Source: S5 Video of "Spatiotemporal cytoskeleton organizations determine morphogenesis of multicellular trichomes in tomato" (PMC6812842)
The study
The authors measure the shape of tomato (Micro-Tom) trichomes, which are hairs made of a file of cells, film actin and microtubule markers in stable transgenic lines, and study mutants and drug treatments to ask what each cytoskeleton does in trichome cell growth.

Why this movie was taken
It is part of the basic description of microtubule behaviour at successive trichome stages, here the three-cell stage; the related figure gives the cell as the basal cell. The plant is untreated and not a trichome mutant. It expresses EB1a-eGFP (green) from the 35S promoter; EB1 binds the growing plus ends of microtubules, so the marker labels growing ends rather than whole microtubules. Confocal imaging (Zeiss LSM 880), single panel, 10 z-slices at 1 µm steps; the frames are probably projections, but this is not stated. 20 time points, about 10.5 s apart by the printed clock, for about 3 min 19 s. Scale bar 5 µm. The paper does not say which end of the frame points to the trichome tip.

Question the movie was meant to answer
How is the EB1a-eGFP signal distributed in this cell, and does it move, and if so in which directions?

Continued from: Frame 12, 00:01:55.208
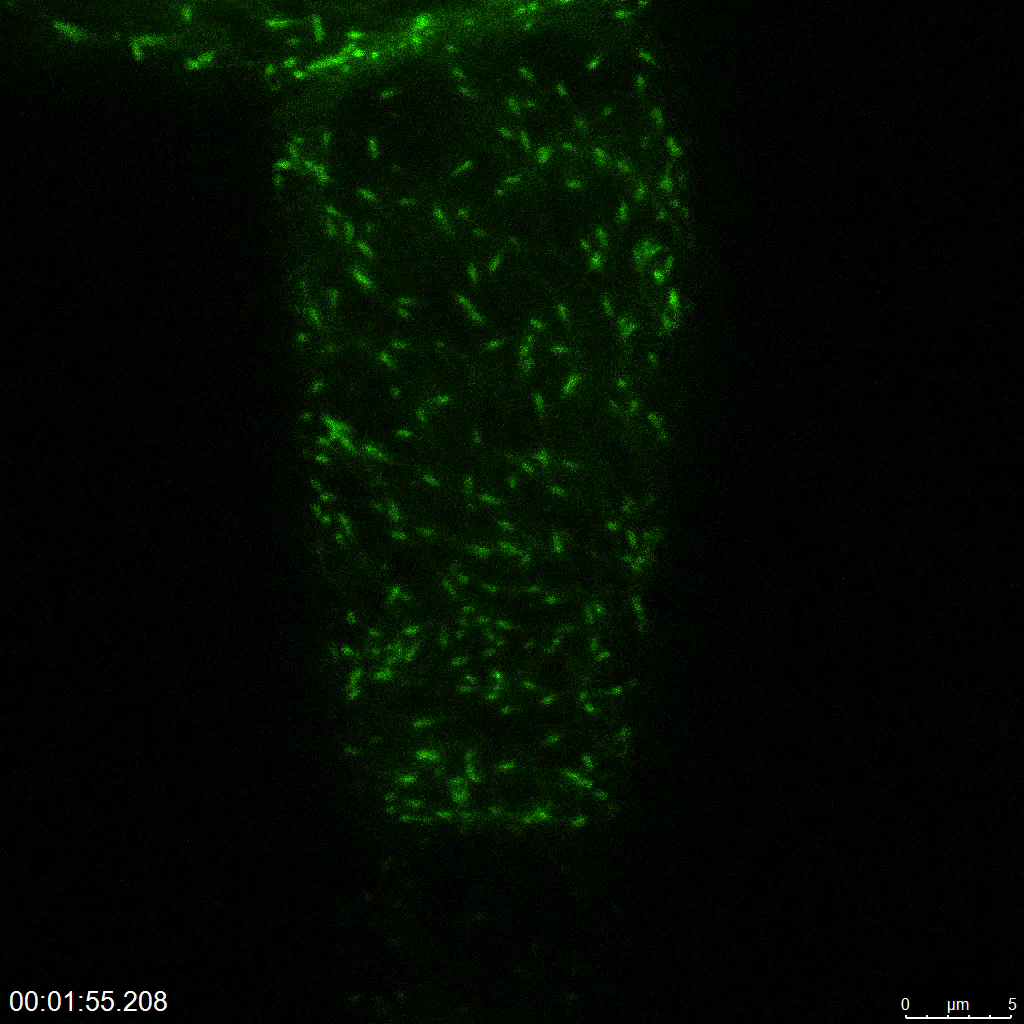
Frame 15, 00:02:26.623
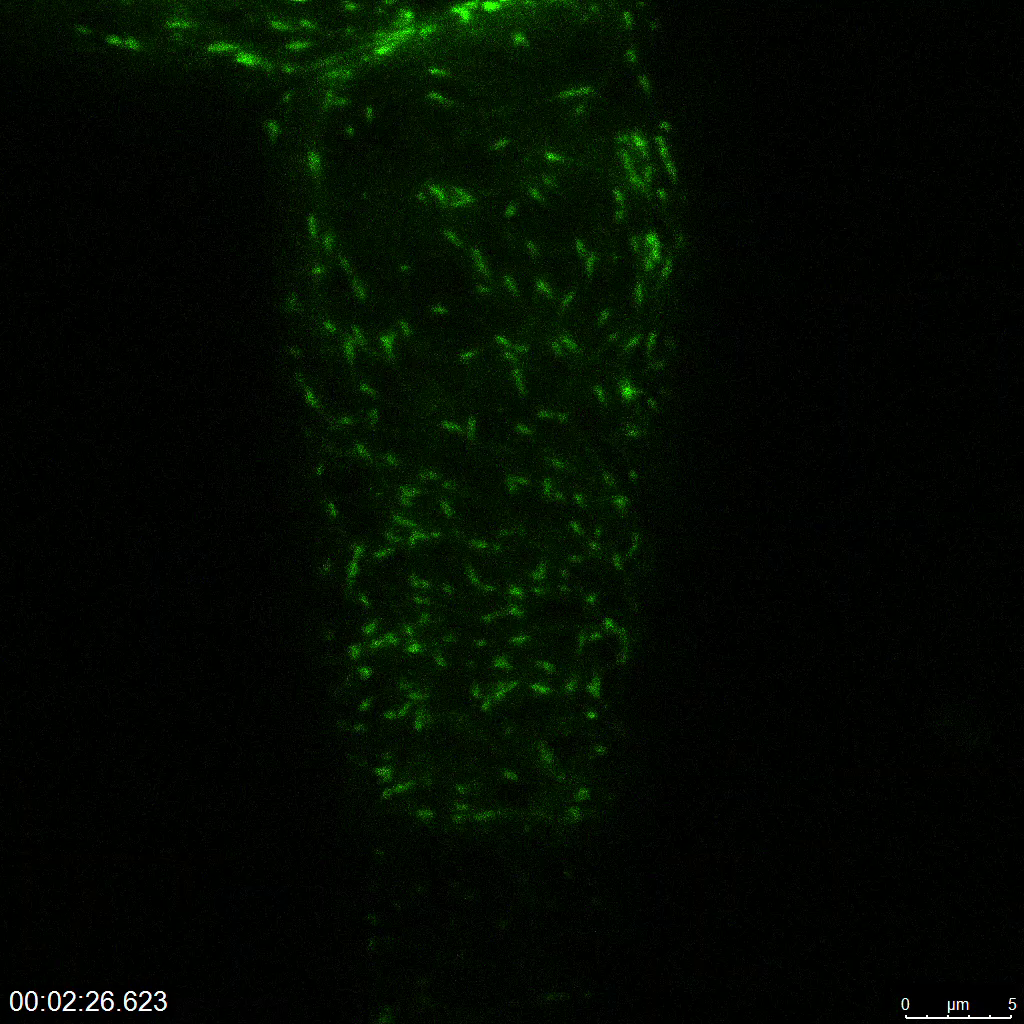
Microtubules in the wider half keep growing toward that end, and now several do so in file. At mid-surface, at least three EB1a-eGFP comets lie along one oblique line, and each probably advanced 1 to 1.4 µm in the last 10 s (6 to 8 µm per minute). Successive ends may be following a shared bundle or older microtubules, although the lattice itself is not visible.

Such tracks seem transient: the slanted group beside one side wall first drew into a line, then shrank to about one comet as its ends advanced toward the wider end.

Comets have gathered lengthwise along the opposite side wall near the wider end, perhaps as ends reach that edge, though seeing it edge-on also stacks signal. The surface facing them has thinned; growth may have fallen there, but a small focus change could contribute.

In the narrower half, comets that are not transverse moved toward the cross wall more often than away from it, so the reversed preference has returned. Near the wall the surface refilled only briefly and has thinned further. The edge-on wall line keeps dimming relative to the cell and the imaged outline has narrowed, so part of this end is probably leaving the focal range.

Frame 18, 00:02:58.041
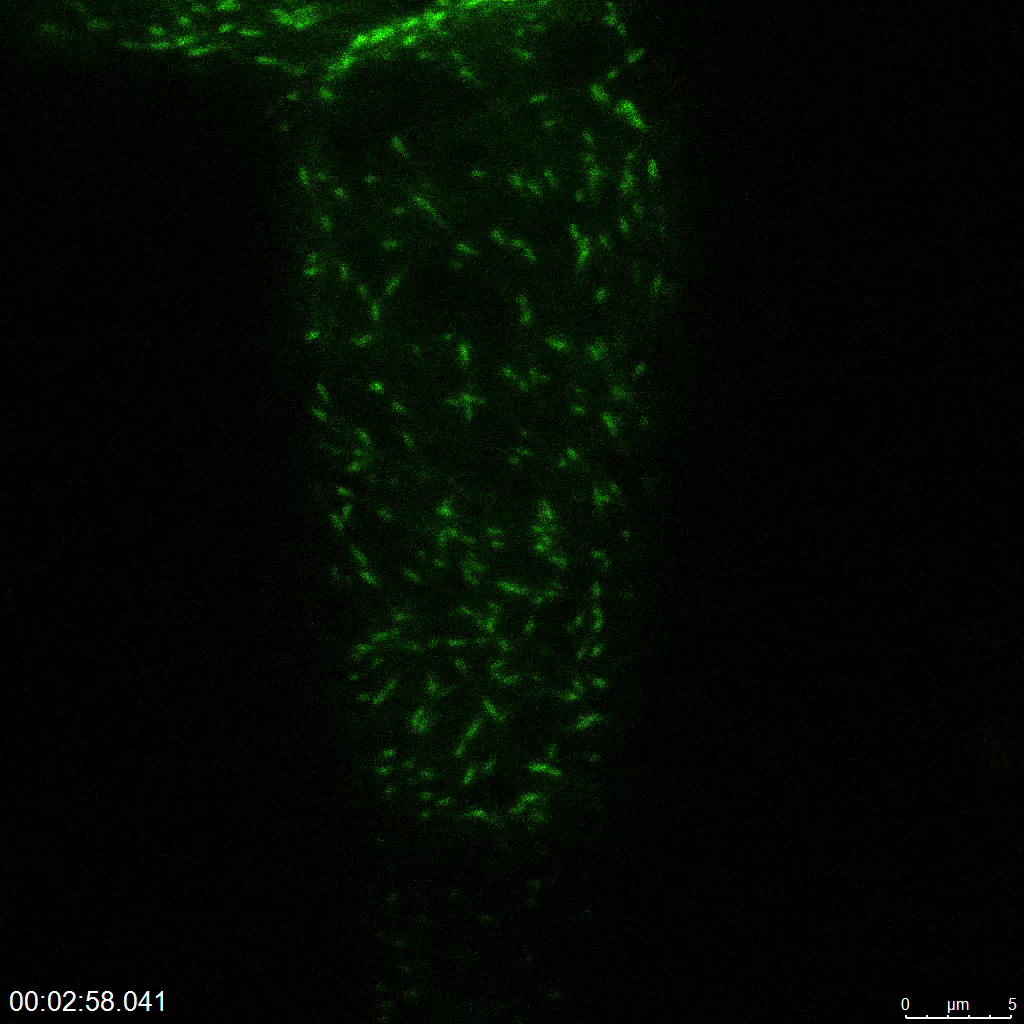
Microtubules in the wider half are still growing toward that end, and three ends can probably be followed through the whole 31 s. Two neighbouring oblique EB1a-eGFP comets at mid-surface advanced about 3 to 3.7 µm (6 to 7 µm per minute). Another climbed obliquely along one side wall into the corner by the slanted boundary, covering about 2.6 µm. A faint fibre trailing one comet may be the weakly labelled lattice it has just built.

The gathering of comets along that side wall dispersed as ends moved on, and the thinned surface facing it partly refilled, so both were transient. At mid-length two comets overlap as a cross, probably ends passing over each other.

In the narrower half, an oblique comet probably shifted about 2 µm toward the cross wall, though several ends on one track could look the same. It agrees with its neighbours: most non-transverse comets there again moved toward that wall, opposite to the wider half. The cross wall keeps a few comets, mostly near its middle, but no longer stands out from the surface, probably in part because its edge-on line is passing out of focus.

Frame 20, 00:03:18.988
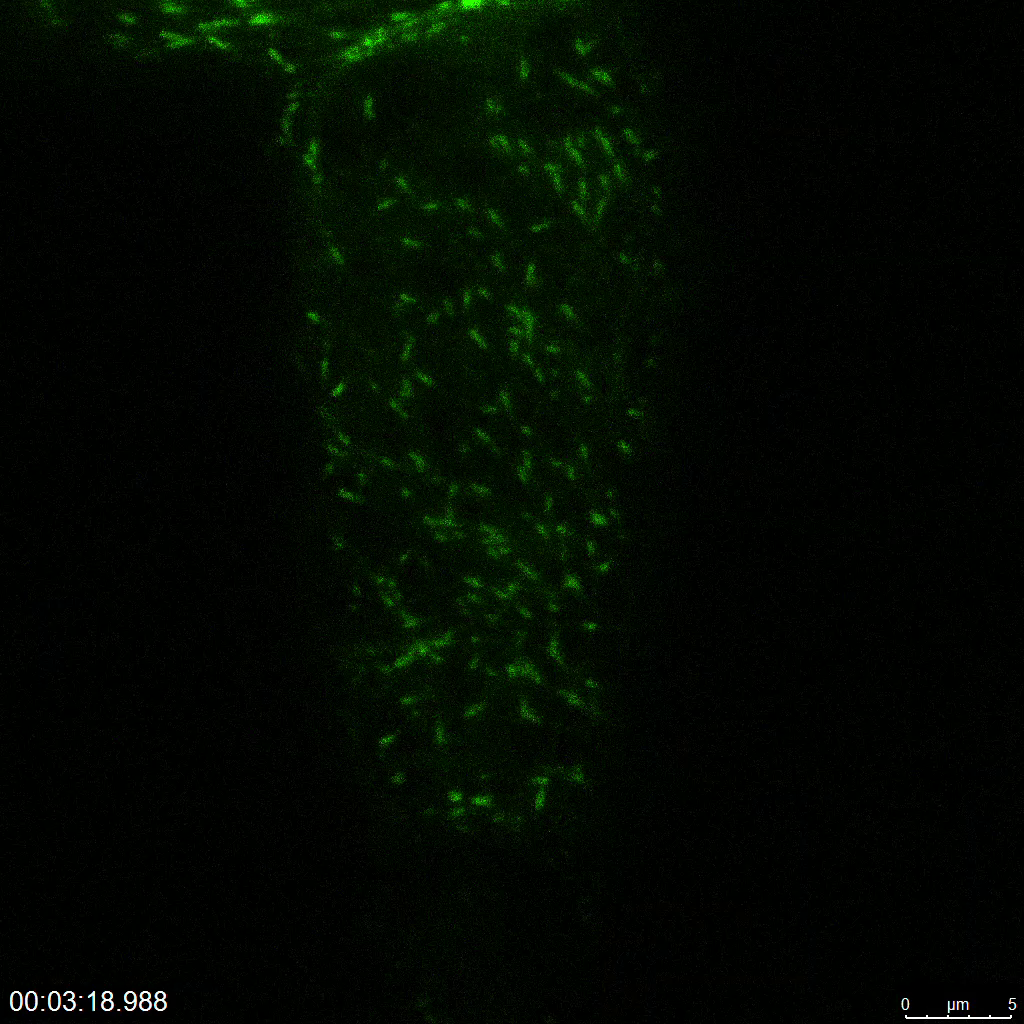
Microtubules in the wider half are still growing toward that end. One nearly lengthwise EB1a-eGFP comet at mid-surface probably advanced about 2.6 µm in 21 s (roughly 7 µm per minute), and nearby oblique comets made similar steps. Close to the wider end, beside one side wall, about ten elongated, mostly lengthwise or steeply oblique comets now form a fan, the tightest local alignment so far. Growing ends probably accumulated there from the surface behind, but a focus change may have helped, since the imaged outline is now 2 to 3 µm narrower than at the start.

The overlapping cross has separated without leaving a lasting bundle, consistent with ends passing over each other. In the narrower half, a new oblique streak about 3 µm long probably combines several ends on one track. The comet heading for the cross wall cannot be followed further, but most non-transverse comets there moved toward that wall in these last intervals, the strongest such majority so far.

Overall, growing ends cover the cell and constantly turn over. Their net headings diverge: toward the wider end over most of the cell, and more weakly toward the cross wall near the narrow end.

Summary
In this interphase-looking trichome cell, many microtubules grow at once over the surface, probably without a central organiser. EB1a-eGFP binds each growing plus end and leaves the ageing lattice, so comets travel as tubulin is added. At 0:00 about two hundred comets cover the surface, obliquely tilted over most of the cell, more transverse and crowded toward the narrower end, and lined up along both end boundaries. Within 10 s nearly all have moved or been replaced.

From the first interval, ends in the wider half advance toward that end at about 5–7 µm per minute, some probably for over a minute without an obvious pause. Nearer the cross wall the net heading reverses, clearly so at 0:42 and again at 2:27–3:19. Local density fluctuates: a mid-cell gap at 1:03 partly refills by 1:24. Ends seem to share a track at 2:27, and a fan of similarly aligned comets forms near the wider end by 3:19.

Signal falls steadily from the start in this cell and its neighbours, most likely by bleaching. The imaged outline also narrows and the cross-wall line fades further than the rest, so a focal shift probably adds to the loss at the narrow end. I do not read either as fewer growing microtubules.

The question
The movie largely answers this. EB1a-eGFP forms short, discrete comets across the cell surface and at both end boundaries, denser toward the narrower end in early frames (0:00, 0:31). The comets move: they typically advance about 1 µm along their own axes in each 10 s interval, while the cross wall shows no matching shift.

They move in different directions in different parts of the cell. In the wider half, nearly all lengthwise and oblique comets head toward the wider end, throughout the movie. This preference weakens with distance and reverses about a third of the cell length from the cross wall. Beyond that point most non-transverse comets head toward the cross wall, a weaker majority that is clear when comets are pooled but not in every interval. Nearly transverse comets, common there, run both ways across the cell. Individual paths in the crowded narrow part often stay uncertain at 10 s sampling.

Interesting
1. Growth diverges from a zone nearer the narrow end, so the cell has two domains of opposite net polarity. Biased nucleation in that zone, or selective survival, could cause this. In young Arabidopsis leaf cells, ends first grow away from a newly formed wall, and this bias is lost when expansion begins [PMC3212562]; here the majority runs toward the cross wall, so nucleation at that wall probably does not dominate. The tapering suggests that the wider end is the base, but that is a guess. Confidence in the divergence is high for this cell, low for its cause. Imaging every 1–2 s in many oriented trichomes, with a nucleation marker, would test it.

2. Successive comets occupy the same lines (1:55 beside a side wall, 2:27 at mid-surface). Bundles or older microtubules may guide new ends. Confidence is low to moderate, because lattices are barely visible. Imaging a lattice marker together with EB1a would show whether ends follow existing microtubules or branch from them.

3. In the adjoining cell beyond the slanted boundary, comets often lie nearly parallel to that boundary and sometimes form long streaks (0:31, 2:27), unlike the oblique tilt here. Neighbouring cells may organise their arrays differently, perhaps with shape or wall stress. Confidence is low, since only one edge of that cell is imaged. Whole-cell stacks with orientation measurements, before and after local ablation, would test this.

